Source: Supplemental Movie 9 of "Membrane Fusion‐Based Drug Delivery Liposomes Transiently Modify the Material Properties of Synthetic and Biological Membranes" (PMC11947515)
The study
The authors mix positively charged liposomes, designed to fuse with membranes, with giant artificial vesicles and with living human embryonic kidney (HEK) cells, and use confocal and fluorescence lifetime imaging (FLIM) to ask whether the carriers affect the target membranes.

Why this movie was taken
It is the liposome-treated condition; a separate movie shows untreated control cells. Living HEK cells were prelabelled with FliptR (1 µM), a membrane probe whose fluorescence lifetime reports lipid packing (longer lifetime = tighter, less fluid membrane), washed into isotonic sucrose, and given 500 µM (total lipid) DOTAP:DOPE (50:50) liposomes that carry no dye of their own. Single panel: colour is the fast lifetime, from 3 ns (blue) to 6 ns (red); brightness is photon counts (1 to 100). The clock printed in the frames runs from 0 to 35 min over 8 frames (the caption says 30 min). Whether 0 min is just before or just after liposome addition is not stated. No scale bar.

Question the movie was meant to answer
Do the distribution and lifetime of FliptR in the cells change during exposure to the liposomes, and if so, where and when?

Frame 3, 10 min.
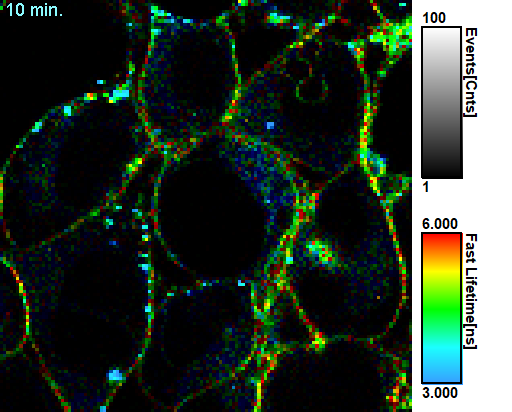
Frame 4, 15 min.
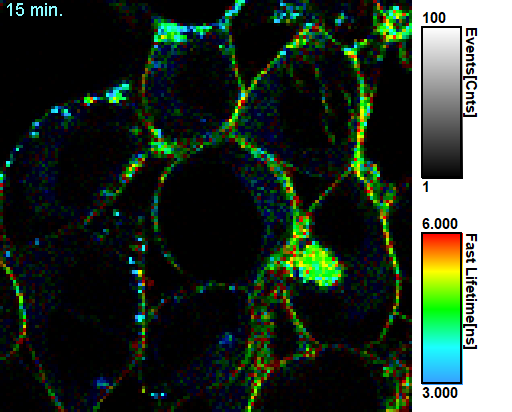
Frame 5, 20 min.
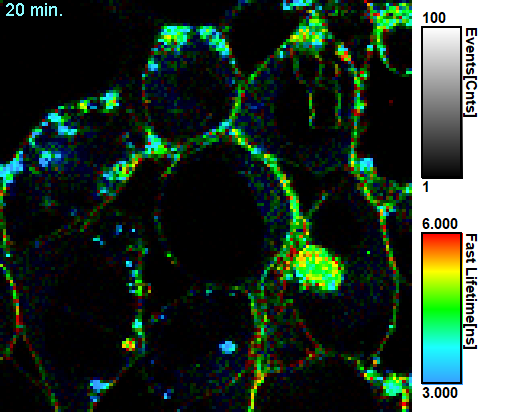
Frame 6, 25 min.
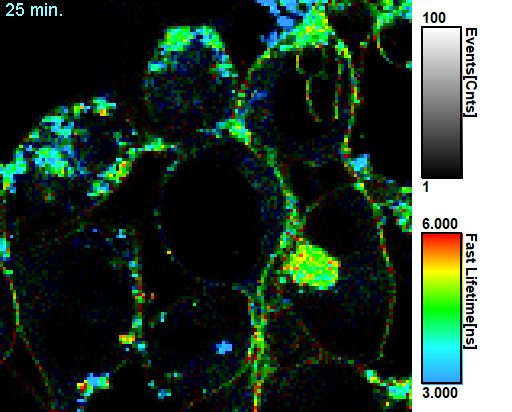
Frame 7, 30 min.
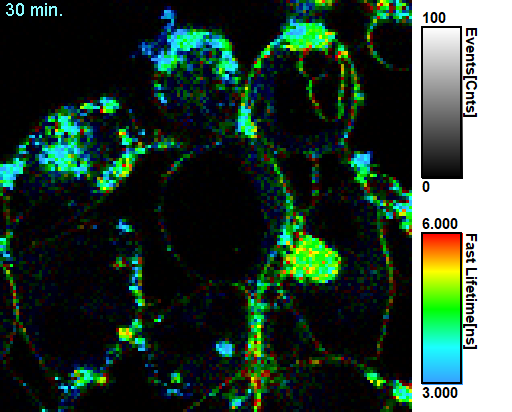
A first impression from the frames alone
Internal membrane loops keep or gain long lifetime while the surrounding surface loses it. Seen: a small ring at 10 min, elongated paired outlines at 15-25 min and closed loops at 30-35 min lie within this cell. At 30-35 min they include many pixels near 5-6 ns, among the longest-lifetime structures left, while the cell's top carries a bright deposit near 4-4.5 ns. No such loops are evident at 0 min. Inference: the membrane is probably derived from plasma membrane, since it is labelled and ordered, yet is not reached by liposome lipid. Possibilities are large infoldings that pinched off before lipid arrived, vacuole-like dilations of the attached surface, or an engulfed neighbour. If excess outer-leaflet lipid drives infolding, these loops would be a shape response to fusion. A neighbouring cell overlapping in depth is a simpler alternative.

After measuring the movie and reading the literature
Internal loops in one cell keep long lifetime
In one liposome-treated cell, dark-centred membrane loops inside the cell outline keep a long-lifetime (tightly packed) signal late in the movie while most other membranes in the field lose it, but one edge of the same cell keeps it too, and a single optical slice leaves the nature and cause of the loops open.

The tests that would settle this finding are missing: no z-stack, no fluid dye with FliptR, and no second treated FliptR movie. Everything below rests on 1 cell in 1 movie.

HEK cells given a high dose of fusogenic liposomes lose the tight packing that FliptR reports. The first reader noticed loops inside one upper-right cell that seemed exempt. The loops are real: from a ring at 10 min to an upper ring and lower elongated loop at 20-35 min they form continuous contours with dark centres.

Two corrections come first. The frames stamped 5 and 15 min are the same image; it probably belongs at 15 min, so the true 5-min state is probably missing (inference). The 0-min frame shows a different section, so absence there does not show that the loops formed during treatment. Second, dim pixels in this display collapse to pure red, green or blue, so isolated red pixels mean little.

With photon weighting and brightness matching, late retention survives. Matched ridges elsewhere fall from 4.91 ns at 0 min to 4.25 ns at 35 min, while loops stay at 4.7-4.9 ns from 20 min on. At 35 min they outrank all 147 local patches, though patches overlap. Across frames and brightness bins loops are longer in 13 of 18; the 15-min image goes the other way in both bins and 20 min in two of three. 'Gain' is not supported. Nor is a contrast with the cell's whole surface: its right edge is inseparable at 35 min (4.77 against 4.95 ns) and nominally longer at 10-20 min; its left edge is shorter (4.32 ns). Short lifetimes cluster at deposits, so loops may simply be membrane with little lipid bound. Loop brightness doubled while the right edge dimmed, possibly a focus change.

What are they? Late lifetime resembles plasma membrane, and interiors hold about 8-28% of the cytoplasmic signal. This slightly favours an infolding or fluid-filled compartment over a cytoplasm-filled neighbour, but a bleb or a neighbour's nucleus would be dark too. The control contains a persistent closed contour within an outline, so overlap is nearly as likely. Liposome fusion as the cause is untested.

The paper prints this field in Figure 6G with times in seconds, loops visible but undiscussed. It argues for PM internalization and draws an invagination, but describes internal material as short-lifetime. Supplementary images were not viewed. The nearest other paper opened, PMC4490354, shows passive infoldings after stretch or osmotic change, smaller and briefer. What is left as new, a retained ordered internal pool, is one unreplicated example.

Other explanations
1) Neighbouring cell, bleb or folded edge overlapping or indenting in depth, about 40%. For: control closed contour; neighbours touch and move; long lifetime expected. Against: interior lacks the 17-23 counts of cytoplasm, though an organelle-free bleb or nucleus would be dark too.
2) Nuclear-envelope folds, about 10%. For: loops lie in or beside the nucleus-like void; a Bodipy cell in S7 has a septum through such a void. Against: late lifetime is long where internal membranes are short (paper). In frame 4 the loop value (4.41) is not long.
3) Engulfed neighbour, about 5%. Against: small, dark, two-lobed, no contents visible.
4) Display artefact for the lifetime part: partly true, dim colours collapse to primaries and clip at 6 ns; late ranking survives brightness matching, so not sufficient alone.
5) Sucrose handling or osmotic change as trigger: not excluded by one control field.
6) Focus change as cause of loop brightening: not excluded.

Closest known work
PMC11947515 (opened): same data; infers PM internalization and describes internal material as SHORT lifetime; passages read do not discuss long-lifetime loops. PMC4490354 (opened by passages) is the nearest other paper opened: passive invaginations and vacuole-like dilations in fibroblasts after stretch release or osmotic change, about 0.5-2 um, resorbed in 2-3 min; same general response, but no liposomes, no lifetime probe, briefer. Left as new: only that such loops, if infoldings, keep long FliptR lifetime during liposome exposure (1 cell). Abstract openings only: PMC9944300, inverse blebs and giant vacuoles; PMC11542918, giant vacuole in detached cells with disrupted actin; PMC7239661, lipid inserted by fusion alters caveola scission.

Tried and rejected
Per-pixel 'red' counts: rejected, dim pixels are rendered as pure primaries. 'Gain' of lifetime: the rise from 4.41 to 4.95 starts from the dimmest frame and is nearly flat from frame 5 when matched. Loops longer than the same cell's whole outer membrane: fails on the right edge, holds on the left. Loops longer than other ridges throughout: fails in frame 4 and most of frame 5. Dating formation to 10 min: rejected, frame 2 repeats frame 4 and frame 1 is another section. S6/S7 voids as replication: rejected, different dye. Three searches returned nothing closer.

